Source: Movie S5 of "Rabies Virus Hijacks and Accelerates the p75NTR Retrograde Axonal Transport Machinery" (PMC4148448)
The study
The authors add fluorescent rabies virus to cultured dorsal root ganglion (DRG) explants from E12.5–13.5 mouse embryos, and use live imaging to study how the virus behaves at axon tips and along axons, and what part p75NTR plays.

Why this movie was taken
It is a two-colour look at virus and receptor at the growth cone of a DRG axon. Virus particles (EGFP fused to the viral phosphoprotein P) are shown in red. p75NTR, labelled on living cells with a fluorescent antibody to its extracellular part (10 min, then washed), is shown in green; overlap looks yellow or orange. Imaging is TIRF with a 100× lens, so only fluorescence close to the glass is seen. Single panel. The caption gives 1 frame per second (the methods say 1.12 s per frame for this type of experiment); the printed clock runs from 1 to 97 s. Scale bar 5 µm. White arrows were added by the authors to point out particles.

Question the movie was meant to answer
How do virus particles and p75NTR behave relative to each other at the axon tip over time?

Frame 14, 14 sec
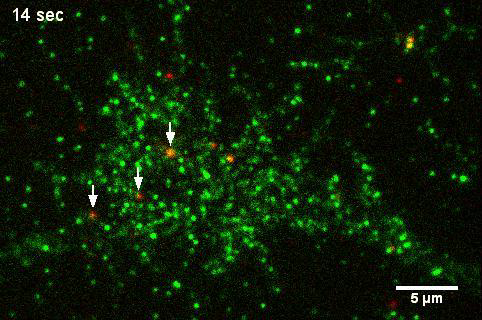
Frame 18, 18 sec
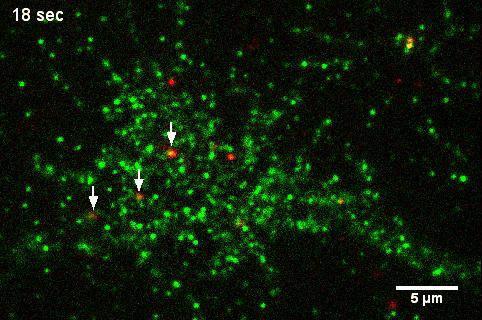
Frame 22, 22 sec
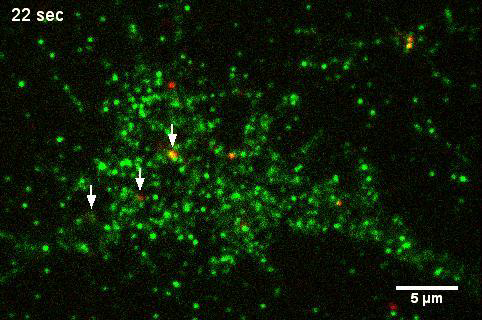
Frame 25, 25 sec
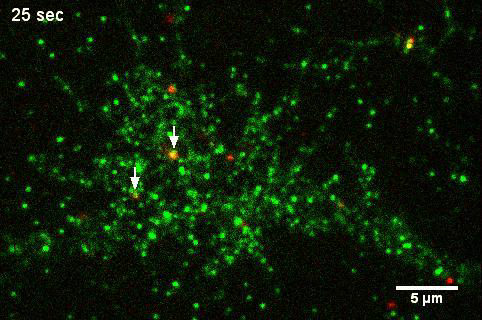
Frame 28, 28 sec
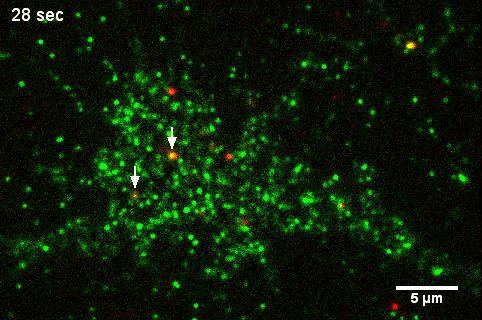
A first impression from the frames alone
Edge virus moves inward and slows before it acquires p75NTR. Frames show a virus settling at the edge by 14 s and creeping inward without clear receptor. It is already slower by 24-30 s, gains partial overlap at 31 s and strong overlap at 38-39 s, then nearly stops. The early speed in the notes, about 0.1 µm per second, is close to reported lamellipodial rearward flow. Inference: another attachment factor couples the virus to flowing membrane or actin, and p75NTR joins later in a slower zone. The order attach, surf, slow, then recruit would put p75NTR after capture in at least some entries. It is one particle.

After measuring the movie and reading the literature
One virus drifts inward before showing receptor label
One of six rabies virus particles seen arriving on a growing nerve tip slid inward for 10–15 seconds with no visible p75NTR label above background, then gained a label spot that moved with it, just as it reached receptor-rich membrane and nearly stopped.

First, what is missing: no actin, no p75NTR-null neurons and no blocking of other attachment factors were imaged, so the proposed cause cannot be tested here. And the full sequence is seen in only 1 of 6 fresh virus arrivals on one cone.

For that particle the observation holds. It appears at frames 13–14 at the base of a filopodium, moves inward about 2.1 µm in 25 s, and nearly parks. Speed falls from 0.10 to 0.07 µm/s near frame 24 and to 0.007 near frame 40. For ten frames its p75 label is no higher than in neighbouring pixels; it is ambiguous from 25–30, clearly raised from 31, and jumps at 38. Virus on bare glass shows almost no green, so this is not bleed-through. Afterwards label and virus keep together better than in any of 148 displaced control tracks, though step-by-step matching over frames 60–85 alone is not unusual.

The interpretation is weaker. Label gain coincides with a threefold rise in visible receptor along the lane, and a stationary receptor spot already sat about 0.35 µm from the stopping place. The early slowing precedes clear gain, but the main stop coincides with strong gain. Receptor was marked by one short antibody pulse and seen by shallow TIRF, so a few unlabelled receptors would look like none. The receptor channel showed no flow.

Other particles limit the claim. A second arrival gained label late but never moved, at a spot that had carried label before. A third was labelled from its first frames and still moved inward 1.5 µm. Three showed no gain beyond neighbours. Virus and NGF in single-colour movies also move inward, so the motion is general.

In the paper, Fig 4A–B appear to be this cone, mirrored, and the top track of Fig 4B is very probably this virus, presented as a p75NTR-binding event. Timing of label gain is not given. Figs 3, S2 and S3 do not address order. The text describes anchoring then travelling, and a later receptor meeting in axons. Surfing before entry is known for rabies virus in Vero cells and HPV on actin flow.

Verdict: a real detail of one particle whose path is already plotted; what is new is only its label timing. A separate attachment factor stays a hypothesis.

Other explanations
1. p75NTR bound from the start but unlabelled or too sparse to see. For: one 10 min antibody pulse, shallow TIRF, sparse label at the edge. Against: nothing in this movie. About 55%; compatible with all data.
2. p75 gain causes the stop. For: strong gain at frame 38 and main stop at 39–40. Against: the partial slowing at about frame 24 precedes clear gain; the labelled (97,217) particle keeps moving. About 25%; a slower zone serves as well.
3. Chance overlap with a stationary p75 spot. For: the spot at (176,104) was there first; step correlation for 60–85 alone is not unusual. Against: overlap lasts about 60 s above all nulls and co-moves. About 10% for the whole association; the frame 38 jump may well be an encounter with that spot.
4. Filopodium or edge retraction rather than surface flow. For: landing at a filopodium base; retraction carries rabies virus in Vero cells. Against: no retraction seen, but the edge is faint. About 20%.
5. Bleed-through, drift, display effects: excluded as main cause.

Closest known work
Nearest: PMC4148448 (source, opened): inward track of very probably this particle (Fig 4B), and later p75 encounter in axons (S9). Left as new: the time order at the cone, in one particle.
PMC4493577 (opened): rabies virus surfs along filopodia, or is brought by retraction, to the Vero cell body. Same surfing before entry; no neurons, no receptor imaged.
PMC2518865 (opened): HPV16 carried by actin rearward flow (2.5±0.9 µm/min), secondary receptor proposed. Same logic, other virus and cells; handover not imaged.
PMC4785137 (opened, review): surfing in many viruses.
PMC12032283 (opened): bat influenza attaches to existing MHCII clusters and then enriches receptor. Similar receptor gain after attachment; other virus and cell.
PMC8708879 (opened): p75NTR single molecules on neurons; no virus.

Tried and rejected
My earlier 'two of two landings' count was selective: all fresh arrivals give 2 of 6 for label after landing and 1 of 6 for moving first. The four others: (197,155) 65 vs 43±22, no change; (97,217) labelled from the start; (215,205) 51 vs 80±36, no gain; (140,193) 43 then 70 vs 66±15, no gain beyond neighbours. (97,217) and (140,193) lie near earlier arrowed particles and may be reappearances; dropping them gives 2 of 4 and 1 of 4. Two more lie off the cone outline: (337,159) and (276,33), no gain.
The second gainer (103,161) did not move (0.08 µm), and its spot had p75 of about 90–130 at frames 16–30, before it landed.
Image correlation for rearward flow peaked at zero shift, with no positive control. My earlier co-movement value was seeded at the virus; redone with displaced tracks. First tracks of the second lander and of S4 failed and were redone.

